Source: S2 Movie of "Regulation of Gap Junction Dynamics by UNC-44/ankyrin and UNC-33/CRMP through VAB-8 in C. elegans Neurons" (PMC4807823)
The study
The authors use the PLM touch neurons of the nematode C. elegans to study how gap junctions are regulated. They follow UNC-9, an innexin (gap junction channel protein), tagged with GFP at its short intracellular N-terminus.

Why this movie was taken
It belongs to a set of three locomotion movies made to check whether the tag disturbs UNC-9. Worms lacking working unc-9 (allele e101) are known to move in an uncoordinated way. The set compares the mutant alone with mutants given back UNC-9, with or without GFP, under unc-9's own promoter (DNA injected at 5 ng/ul). The caption says this worm carries the GFP-tagged version; the strain table appears to list the untagged version for this movie, so which one is shown is not certain. The view is a single panel of a worm on a plate, apparently in plain transmitted light; no fluorescence is shown. No clock or scale bar is visible in the frames supplied, and the frame interval and magnification are not given.

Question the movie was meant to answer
How does an unc-9 mutant worm carrying this transgene move?

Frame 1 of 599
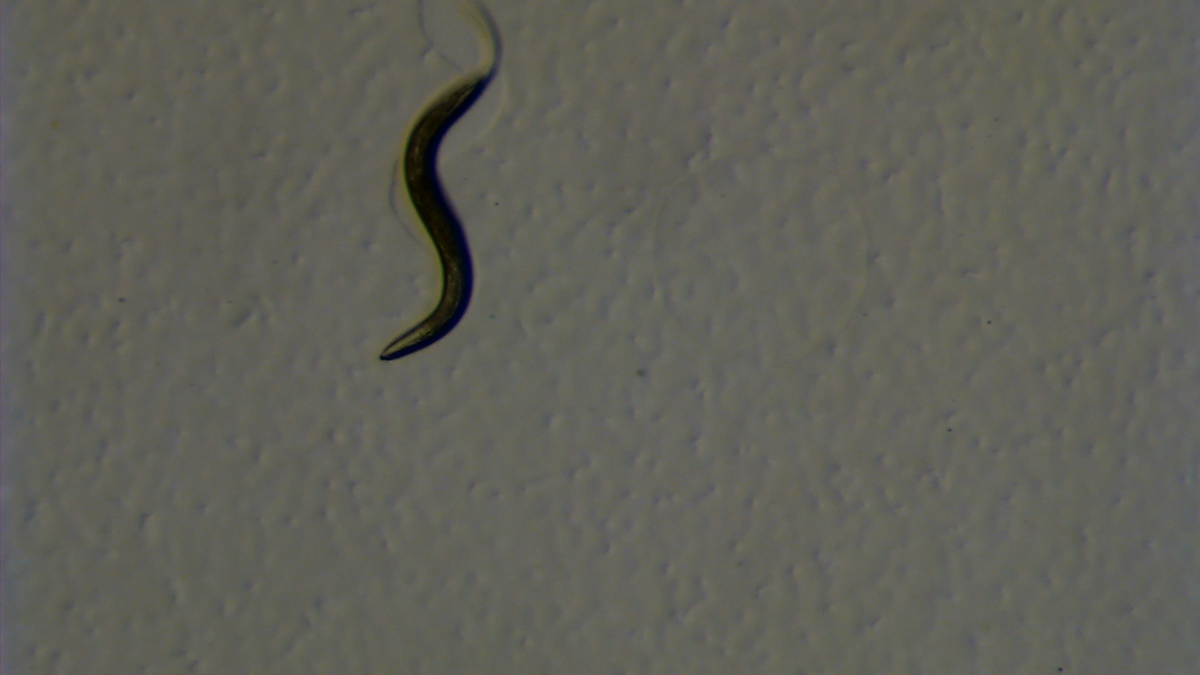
The system is a crawling *C. elegans*, whose locomotor circuit bends the body by contracting muscle on one side while relaxing the other. In normal worms, AVB interneurons drive the B-type motor neurons for forward crawling, and AVA drives the A-type for backing. Bends then pass along the body, partly through stretch feedback, and push against the agar. UNC-9 contributes to electrical coupling at several points here, including interneuron to motor neuron and muscle to muscle, and without it worms typically kink and fail to propagate smooth waves. The movie asks whether restored UNC-9 supports coordinated crawling. If this is the GFP version, it also tests whether a tag on the N-terminus, a region implicated in gating in related channels, spoils the channel. It tests whole-animal function, not PLM junctions directly.

The worm now holds smooth, alternating bends with no sharp kink, so opposing muscles are contracting in an ordered pattern along its length. The lower, paler tip is probably the head, its clear region being pharynx ahead of the darker, granule-filled intestine. A curved groove continues from the opposite end, suggesting that the tail has been following the head's path in forward crawling. One posture cannot show wave propagation, so rescue remains to be judged.

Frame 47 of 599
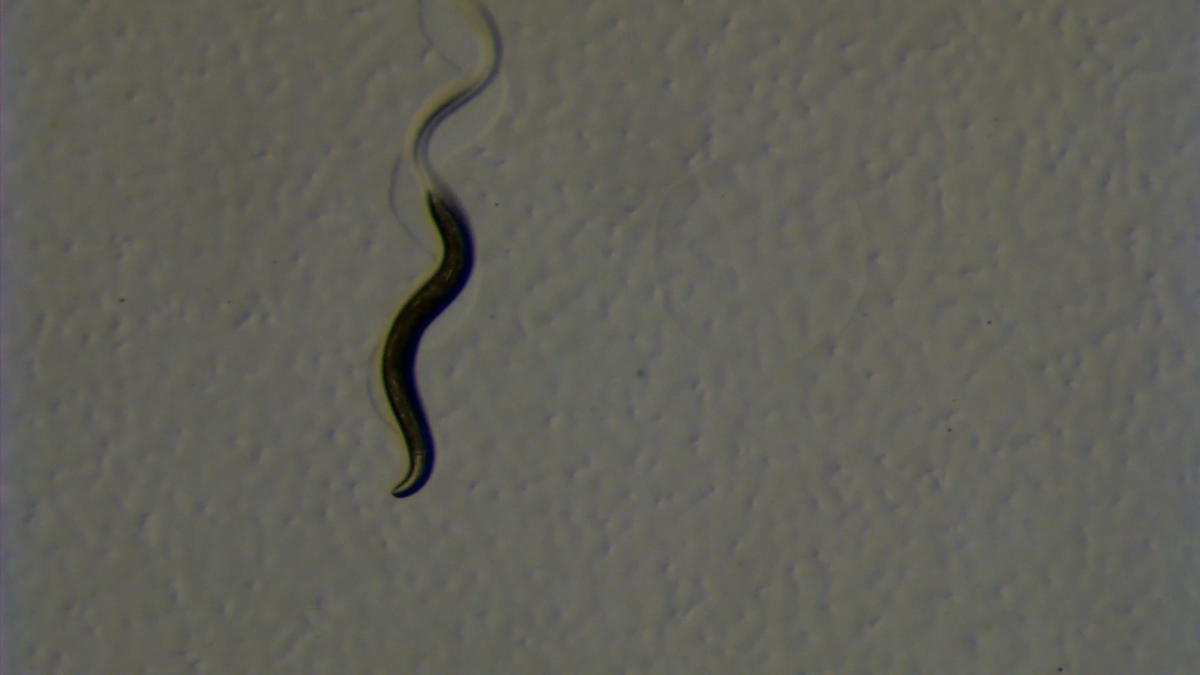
The worm is crawling forward by making new bends at the head and passing them toward the tail. The pale end leads and the trailing end retraces its groove, which settles the earlier guess about which end is the head. The head swings to one side and then back, about one full cycle, while the worm advances a bit less than half its length. The bend that began just behind the head stays nearly fixed on the agar as the body slides through it, and now lies near the tail. The wave therefore travels backward along the body about as fast as the worm moves forward, with little slip.

This points to sequential, alternating dorsal and ventral muscle contraction, probably from sustained AVB drive to B-type neurons plus stretch feedback. In other work, UNC-9 in B neurons pairs with UNC-7 in AVB. The lack of kinks or stalls fits working UNC-9, though the mutant-alone movie is needed to establish rescue.

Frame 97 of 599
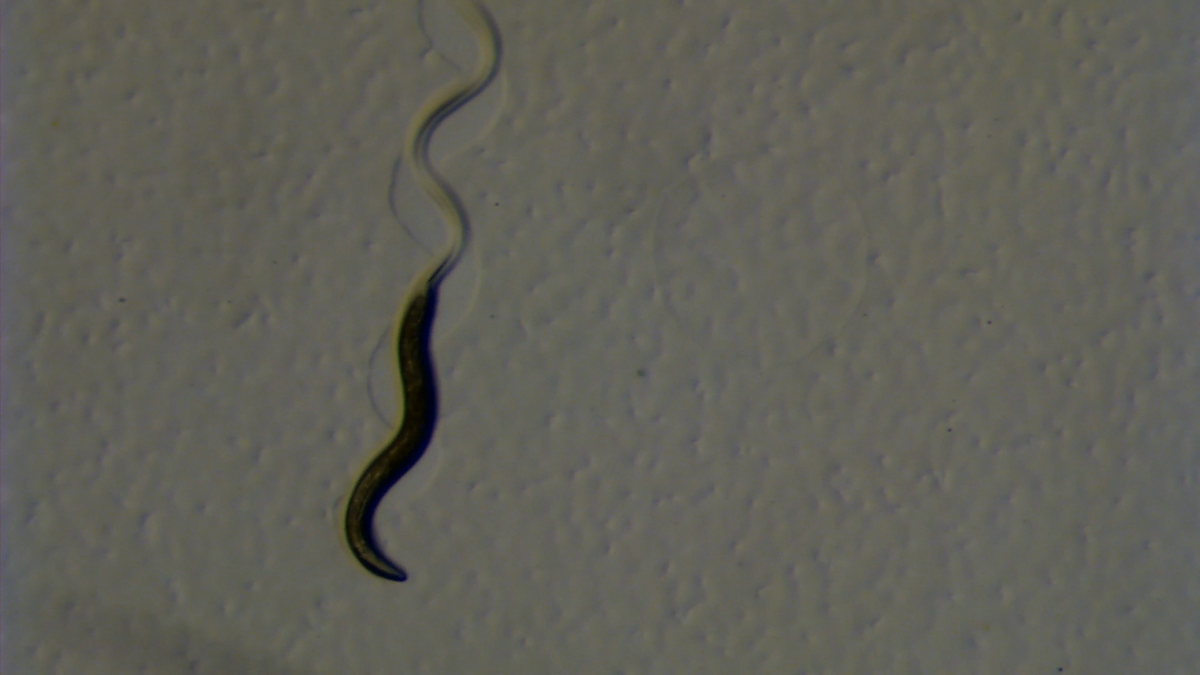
The worm keeps crawling forward, with the head starting a new half-cycle of the wave. The head first deepens its existing bend, turning almost at right angles to the body, then straightens and curls to the opposite side. The reversed curve is now a broad bend just behind the head, so activity is switching between the dorsal and ventral muscles in order. In other work, SMD and RMD motor neurons help shape such head swings.

Traction looks less efficient than before. The worm gains only about a quarter to a third of its length, and the bend that was behind the head has slid tailward across the agar, carrying the midbody sideways out of its earlier path. The earlier "little slip" therefore does not hold here. A shallow groove or the flatter midbody bends could explain this; weaker muscle drive is also possible. Alternation and propagation persist without kinking or backing, consistent with at least partial UNC-9 function.

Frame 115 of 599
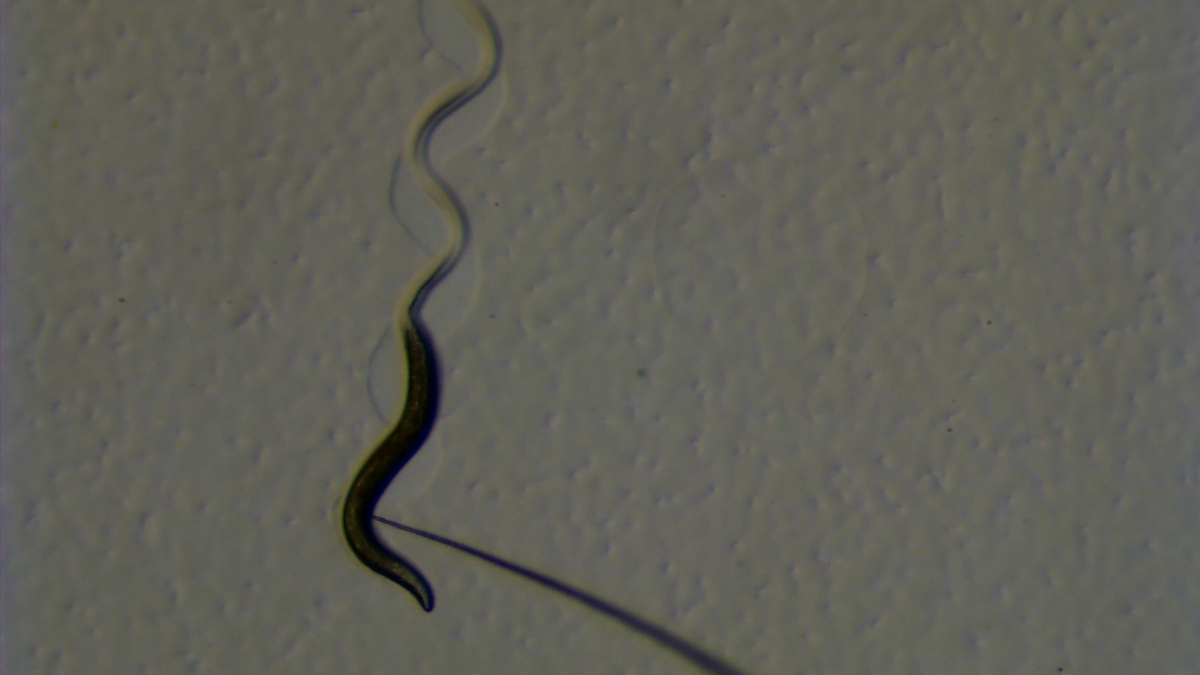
The worm keeps crawling forward while the experimenter brings a fine hair-like probe to its side. The bend behind the head stays nearly fixed on the agar as the body slides through it, and the tail advances about an eighth of a body length. Slip is therefore slight over this stretch, so the poorer traction noted earlier was not lasting. The head deepens its turn, then starts curling back before the probe reaches the body, so this reversal of bending is probably part of the ordinary swing, not a touch response.

The probe meets the body's edge about a third of the way back, within the anterior touch field. In other work, gentle touch here opens MEC-4 channels in ALM and AVM, which promote backing through AVD and AVA while inhibiting forward command neurons. No backing is visible yet: contact may be too recent or too light. The next frames can test whether this worm switches to coordinated reversal.

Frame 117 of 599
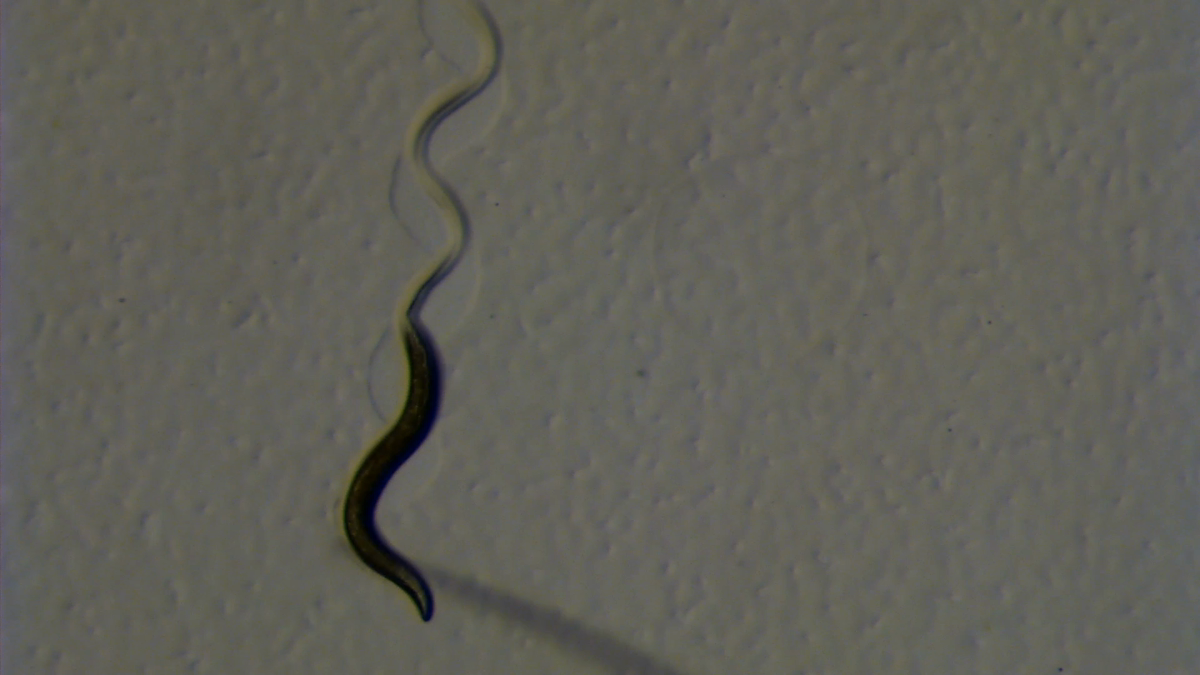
The worm has not yet answered the touch with backing. The head tip creeps slightly farther forward and keeps curling into its new swing, continuing the movement that began before contact. The body holds the same two bends, and the tail shows no clear advance. Forward drive may be starting to pause, but two frames are too few to separate that from ordinary slow progress.

The probe stays against the anterior flank, then blurs out of the worm's plane and shifts headward, apparently lifted across the body. The stimulus was therefore brief. In other work, MEC-4 channels in touch neurons respond quickly both when pressure is applied and when it is removed, so ALM and AVM could be signaling now. The command neurons would still need to shift from AVB toward AVA drive, and the muscles to follow. The lack of backing is therefore not evidence of a touch or UNC-9 defect.

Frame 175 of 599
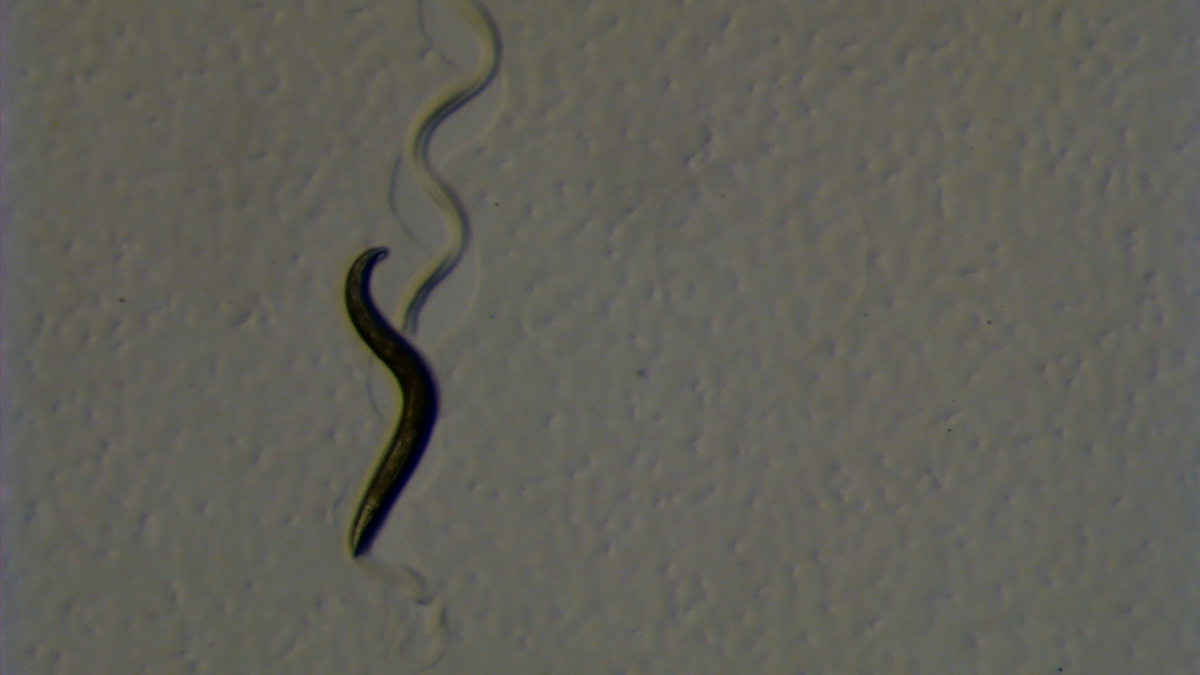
The worm switches from forward crawling to coordinated backing, but only after the probe comes back. With the hair lifted clear, it keeps crawling forward for roughly 15% of a body length, so the first, brief contact on the flank did not by itself stop it. The probe then returns in sharp focus and lies across the head near the nose for several frames. The worm stops advancing while it is there, straightens its curled head as the probe lifts away, and within a few frames the tail leads out of the old groove. The head withdraws along its own track by roughly 40% of a body length.

New bends now start at the tail, first to one side and then curling to the other. They stay nearly fixed on the agar as the body slides back through them, so the wave runs tail to head with little slip. This fits AVA driving A-type motor neurons. The second contact is the likely trigger, through ALM/AVM or nose sensors such as ASH and FLP; a delayed response to the first, or a spontaneous reversal, is less likely. The head shows no obvious swinging while backing; in other work, tyramine from RIM suppresses head swings during touch-evoked backing.

In other work, UNC-9 in A neurons pairs with UNC-7 in AVA, so kink-free backing extends the evidence for working UNC-9 to this circuit.

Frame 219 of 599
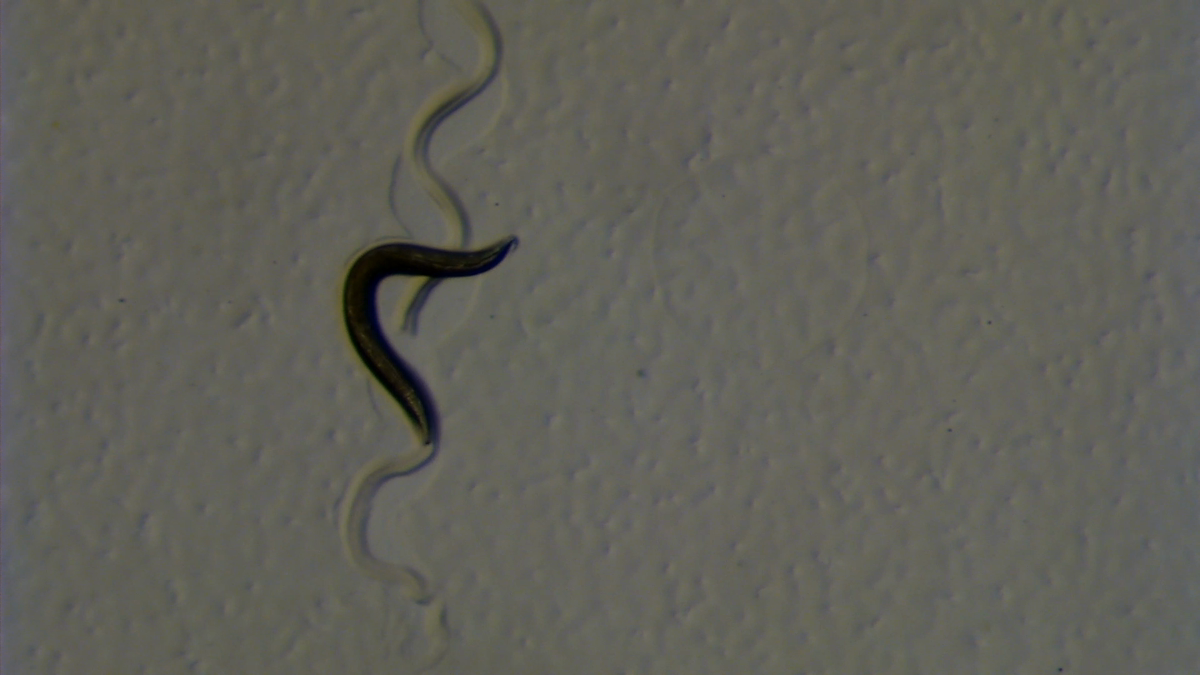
The worm keeps backing steadily, adding about another 40% of a body length with no probe in view, so backward drive outlasts the stimulus. This probably reflects sustained AVA command to the A-type motor neurons, with forward drive still suppressed.

The tail bend seen earlier deepens to roughly a right angle and stays nearly fixed as the body slides back through it. The tail then straightens and begins curling the other way, starting the next half-wave, while the midbody bend is left at the head. Opposing muscles thus still alternate in a tail-to-head sequence, without kinks or stalls.

The tail crosses the old forward groove, so new tail bends, not the existing track, set the backing path. The anterior body curves more strongly midway and its groove departs from its earlier line, showing some sideways slip. The head bends once without rapid swinging, as expected if foraging movements remain suppressed. The extended reversal strengthens the case for working UNC-9 in backward locomotion, though not for full rescue.

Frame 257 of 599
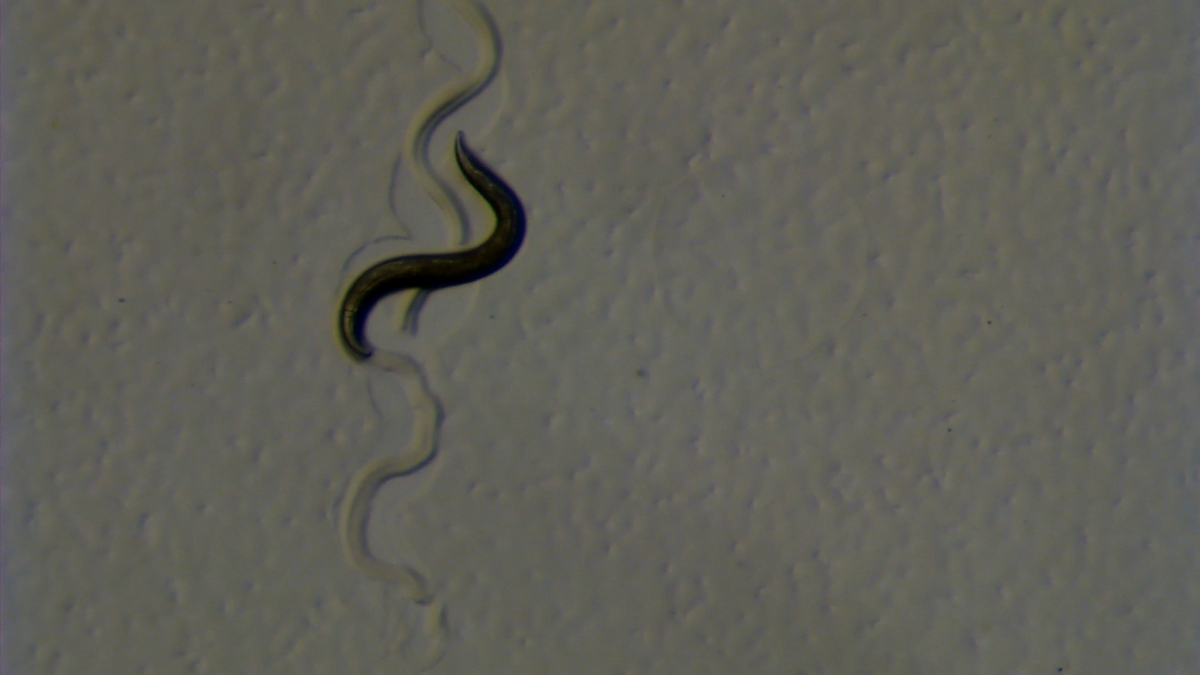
The worm is still backing without a visible pause, so the AVA-to-A-type motor neuron drive has probably stayed on well past the touch. It retreats by roughly another third of its body length.

The tail curl that was just starting grows into a full bend, with the muscles on the opposite side now contracting. The tail then straightens away from it. This bend and the older one ahead of it stay nearly fixed on the agar while the body slides back through them, so the tail-to-head wave keeps good traction.

As the older bend reaches the head, the head curls strongly toward its inner side and sweeps sideways, pressing a new curved groove instead of retracing the body's path. This is probably the wave arriving in the neck muscles, since no back-and-forth swinging appears. In other work, long reversals often end in a deep ventral head bend and a turn, but no turn is visible yet, and I cannot tell ventral from dorsal here.

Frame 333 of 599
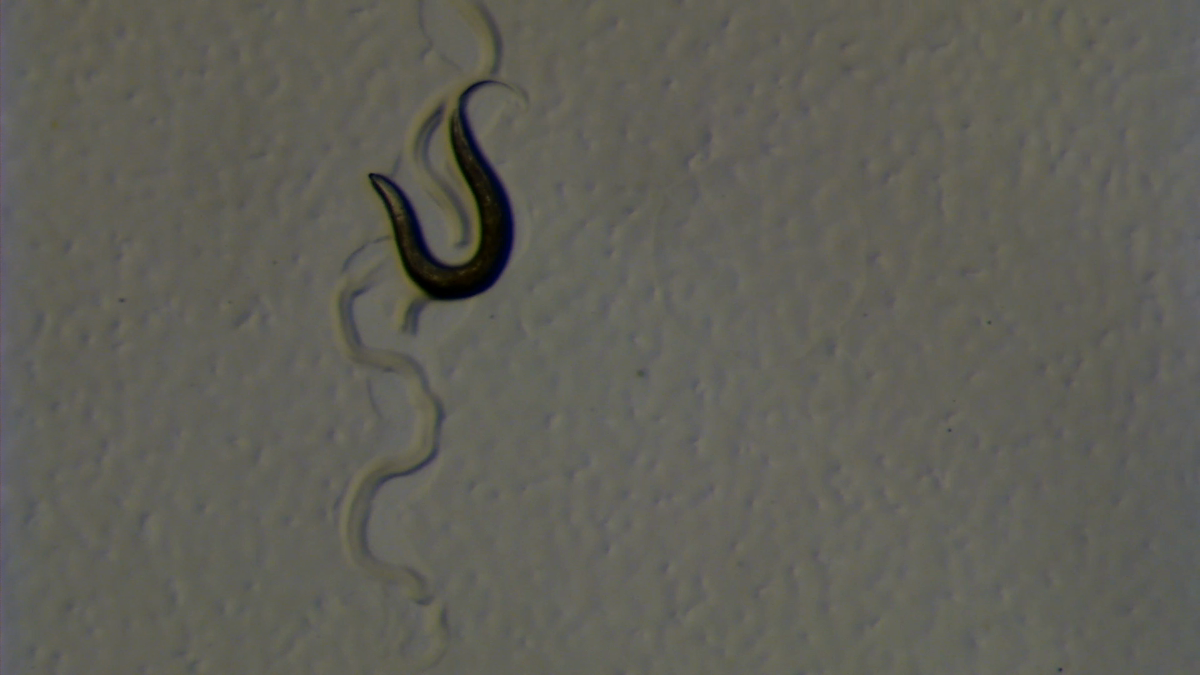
The worm stops backing and turns sharply into forward crawling, so command has probably shifted from AVA back to AVB. It first backs about another quarter of a body length, curling the tail to the opposite side while the head straightens. The head curl noted earlier was therefore not the start of the turn.

After a brief pause, the head folds tightly toward the inside of the midbody bend, forming one deep U. The tail then slips forward out of its last curve, leaving an empty groove. The U stays nearly fixed on the agar as the body enters it, and the head begins curling the other way, so propagation and traction resume. The new heading is almost opposite to the earlier forward run.

This is an open, omega-like turn. In other work, escape turns bend ventrally, using SMDV and RIV, so the inner side is probably ventral. The deep bend looks like steering, not a kink; its smooth release fits working UNC-9 in both directions.

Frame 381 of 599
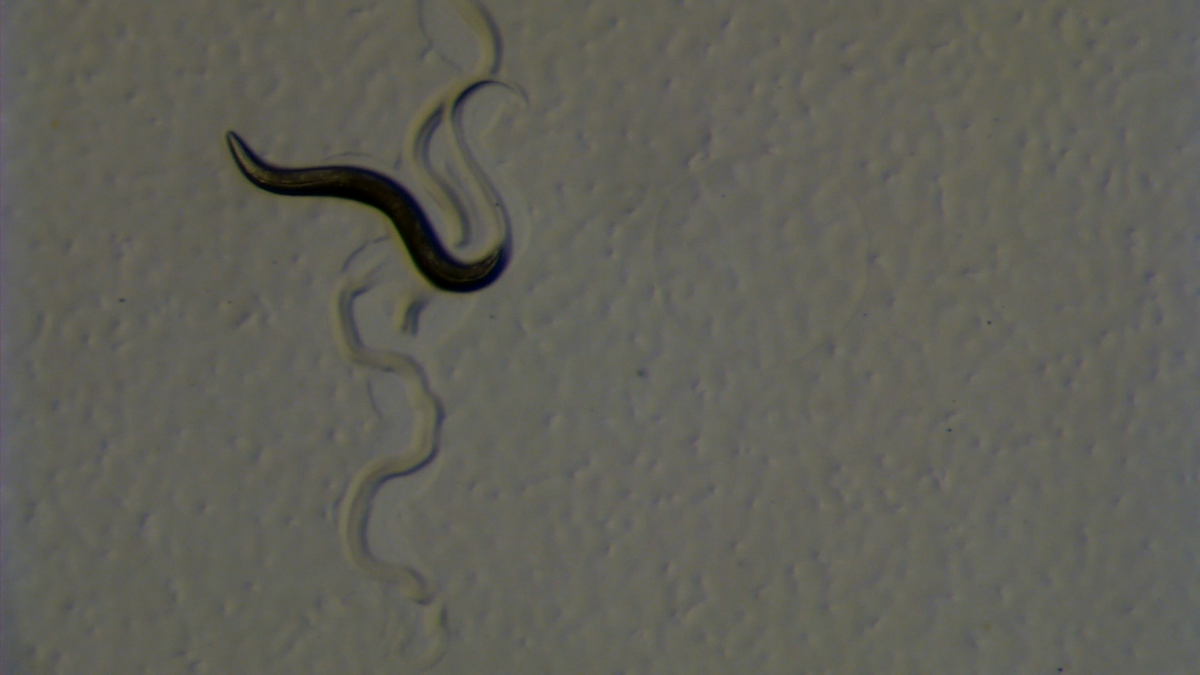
The worm completes the escape turn and settles into steady forward crawling, which fits AVB-to-B-type drive being fully re-engaged. The head, which was just beginning to uncurl, swings fully to the opposite side, then back to the U's inner side, in about one cycle of ordinary head bending, while the worm advances a little under half its length. The muscles on the two sides have therefore resumed alternating; one side is not locked in contraction.

The deep U stays nearly fixed on the agar as the body slides through it, and is now just ahead of the tail, which follows the same groove. The next bend starts as a sharp head hook and broadens into a shallow shoulder, with a faint groove beside it showing slight sideways slip. The earlier "almost opposite" heading was only momentary: as the counter-bend straightens the path, the net turn is closer to 120°.

Passing such a strong bend tailward without a kink further supports working UNC-9 in forward crawling, although the untreated mutant is still needed for comparison.

